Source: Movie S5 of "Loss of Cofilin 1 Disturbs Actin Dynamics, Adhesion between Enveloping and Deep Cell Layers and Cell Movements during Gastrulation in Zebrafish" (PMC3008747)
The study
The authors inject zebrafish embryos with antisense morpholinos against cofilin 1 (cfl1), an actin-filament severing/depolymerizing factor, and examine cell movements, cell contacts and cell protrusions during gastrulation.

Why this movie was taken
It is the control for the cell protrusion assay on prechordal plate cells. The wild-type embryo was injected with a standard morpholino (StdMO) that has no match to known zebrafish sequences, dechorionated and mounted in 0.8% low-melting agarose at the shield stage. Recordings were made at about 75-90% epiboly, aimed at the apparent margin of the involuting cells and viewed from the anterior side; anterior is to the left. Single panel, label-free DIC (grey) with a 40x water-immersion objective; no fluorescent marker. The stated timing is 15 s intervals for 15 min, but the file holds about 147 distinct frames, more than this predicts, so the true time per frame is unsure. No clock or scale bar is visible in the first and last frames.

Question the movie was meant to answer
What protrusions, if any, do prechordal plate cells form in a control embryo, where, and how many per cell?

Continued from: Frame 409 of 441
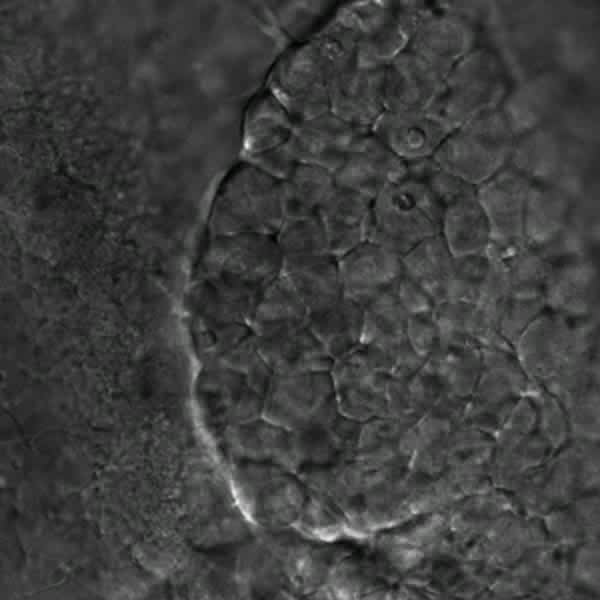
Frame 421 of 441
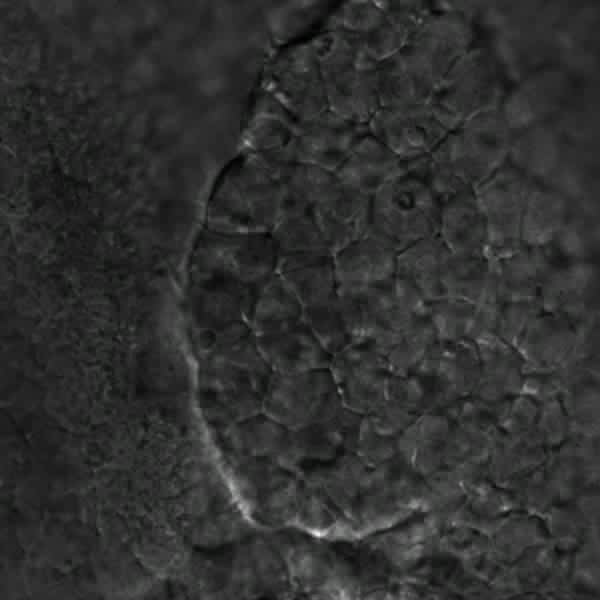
The front cells pull back the fine processes on the upper flank. The two converging streaks there persist at first, shorten into a stubby, branched projection, and by the end only a short pointed base stands at the margin. Filopodial bundles probably disassembled or were drawn in, or swung out of the focal plane. A pale patch beyond the dark edge has no sharp outline and follows a larger blurred patch in the same place, so it is probably out-of-focus tissue or the process itself rather than a bleb.

At the foremost region, the faint slanting streak first becomes clearer, gives way to short, nearly perpendicular spikes, and ends as a slanting process close to the margin. Protrusion thus persists at this site while orientation changes, through pivoting or replacement.

The lower-flank cell regains tiny spikes late on its rim, so the smooth edge noted earlier was brief. The straight contact between front cells sharpens, but other contacts blur, indicating a focus shift rather than junctional tightening. The margin makes no clear advance, and the cells stay closely apposed.

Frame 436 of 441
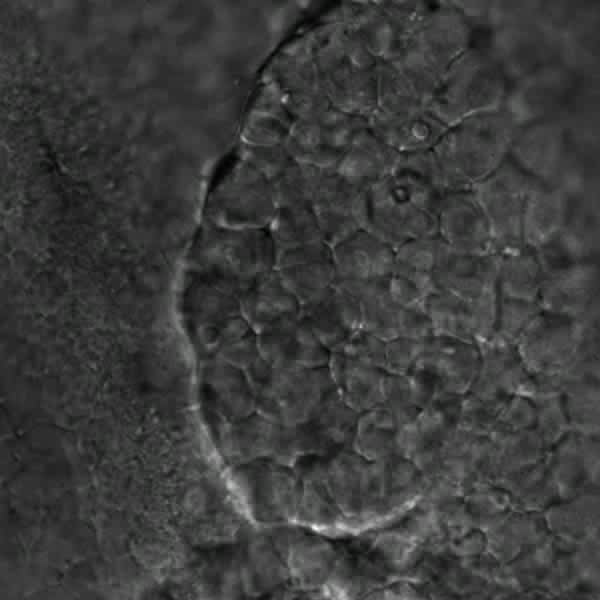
The front cells exchange most fine processes for broader edges, but not all at once. At the foremost region the slanting process stays for about half of the interval and shrinks to a knob. A straighter process then projects anteriorly for a single image, leaving an almost smooth pale rim by the end. The lower-flank cell's tiny spikes sharpen first, then merge into a wider, fuzzy rim with only faint streaks. Bundled filopodial actin probably disassembled while a thin lamellipodial sheet remained, though refocusing could also blur spikes into a band. Between these two sites, a short spike crossing the margin appears partway through and is still there at the end, so filopodium-like processes need not all be brief.

On the upper flank, the pointed base regrows into an upright, tapering process that becomes hooked or looped at its tip before blurring into a pale patch. Growth from a narrow base favours a filopodium over a bleb. A small, blunt step forms late on the front cell above the straight contact.

That contact now looks bowed, from reshaping or a new optical section. Cells stay closely apposed, and no clear net advance is shown.

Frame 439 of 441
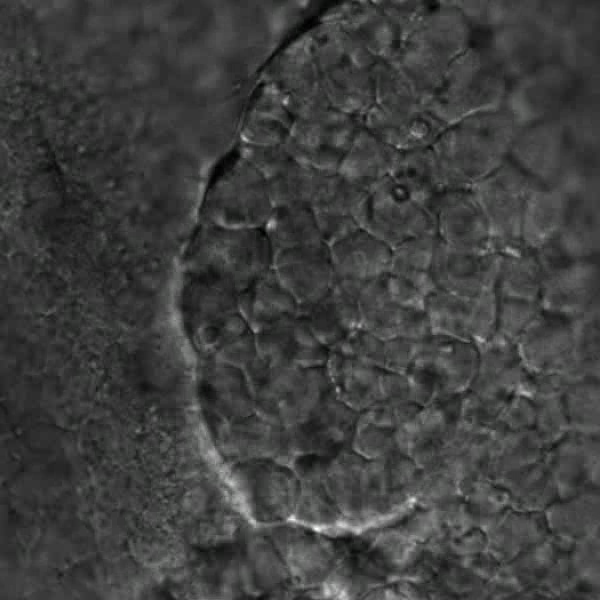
The front cells hold their protrusive state over this very short interval, about one distinct time point, so little biological change is expected. The pale rim along the foremost region and lower flank remains, slightly softer. The small spike crossing the margin between those sites keeps its position but looks fainter, which fits a filopodium starting to disassemble or simply slipping out of focus. The blunt step on the front cell above the straight contact also persists, so it is more than a momentary flicker, though without an actin marker it could be a low lamellipodial edge or a shallow bleb.

The lower-flank cell shows a clearer rounded rear boundary, and several interior contacts sharpen together. This indicates a new optical section rather than cells rounding up or tightening their junctions. The margin makes no clear advance, no new long process or convincing bleb appears, and the cells remain closely apposed.

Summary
The prechordal plate works as an adhesive group whose front cells probe ahead while holding their neighbours. Actin probably drives the fine processes, with cofilin recycling filaments and E-cadherin maintaining cohesion, but DIC shows none of these molecules. At 15 s per distinct image the movie would last about 37 min, not the stated 15, so I give frames; three frames make one distinct image.

Front cells extended filopodium-like processes from frame 1, lost most by 13 and resumed between about 34 and 70. A long upper-flank process dominated at 97. Processes fanned from the lower flank at 103–115, and a rounded lobe grew and shrank on the upper flank at 127–145, followed by a broader swelling there at 151–172. The margin quietened at 292, then a lower-flank cell made a spiked sheet by 307. Several sites were active together at 343–352; activity later moved among the upper flank (355–367), a front-cell contact (364–385) and the foremost region (391–433), ending with broader rims (436–439). The margin shifted anteriorly by about 1–1.5 cell diameters overall, but yolk landmarks moved roughly 1.5–2 times as far, so the plate did not gain ground on the visible yolk surface. Cells stayed closely apposed.

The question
The movie answers this partly. Control front cells mainly form thin, filopodium-like processes on their free anterior edges (frames 1, 70, 97, 367, 382), often visible for about 3 to 10 distinct images. Broader, probably lamellipodial edges occur too, most convincingly the spiked sheet at 307. Blebs are rare: the half-cell-wide sphere at 127–142 is the one convincing case, and the broader swellings at 61–67 and 151–172 are candidates. Other work finds all three types in wild-type prechordal plate leading cells [PMC2994655].

Active sites often show one or two fine processes, and the lower-flank cell at 307 probably made several. Many front cells show none at a given moment. A reliable count per cell is not possible, since focus drifts, many bases cannot be assigned and interior protrusions would be hidden by packing.

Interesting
1. Front cells repeatedly protrude near one straight cell–cell contact (298–385). Junctional actin might seed protrusions, or the contact might simply lie in the best focus. Confidence is low to moderate. Mosaic labelling of membrane, F-actin and E-cadherin could test whether protrusion sites are enriched beside junctions.

2. One stretch of upper-flank margin, probably one cell, rounds outward three times (61–67, 127–142, 151–172), the second time from the base of a fine process. Locally weak membrane–cortex attachment might make it prone to blebbing: reducing attachment increases blebs in this tissue [PMC2994655]. Confidence is high for the sphere, low for the mechanism. Membrane and F-actin labels would show whether each lobe starts without cortex.

3. The yolk surface shifts anteriorly faster than the plate margin. The yolk might flow forward beneath the plate, but stage drift, embryo rotation or differences in depth could contribute. Confidence in the difference is high, in its cause low. Tracking yolk granules, plate nuclei and fixed beads in the agarose would distinguish these.

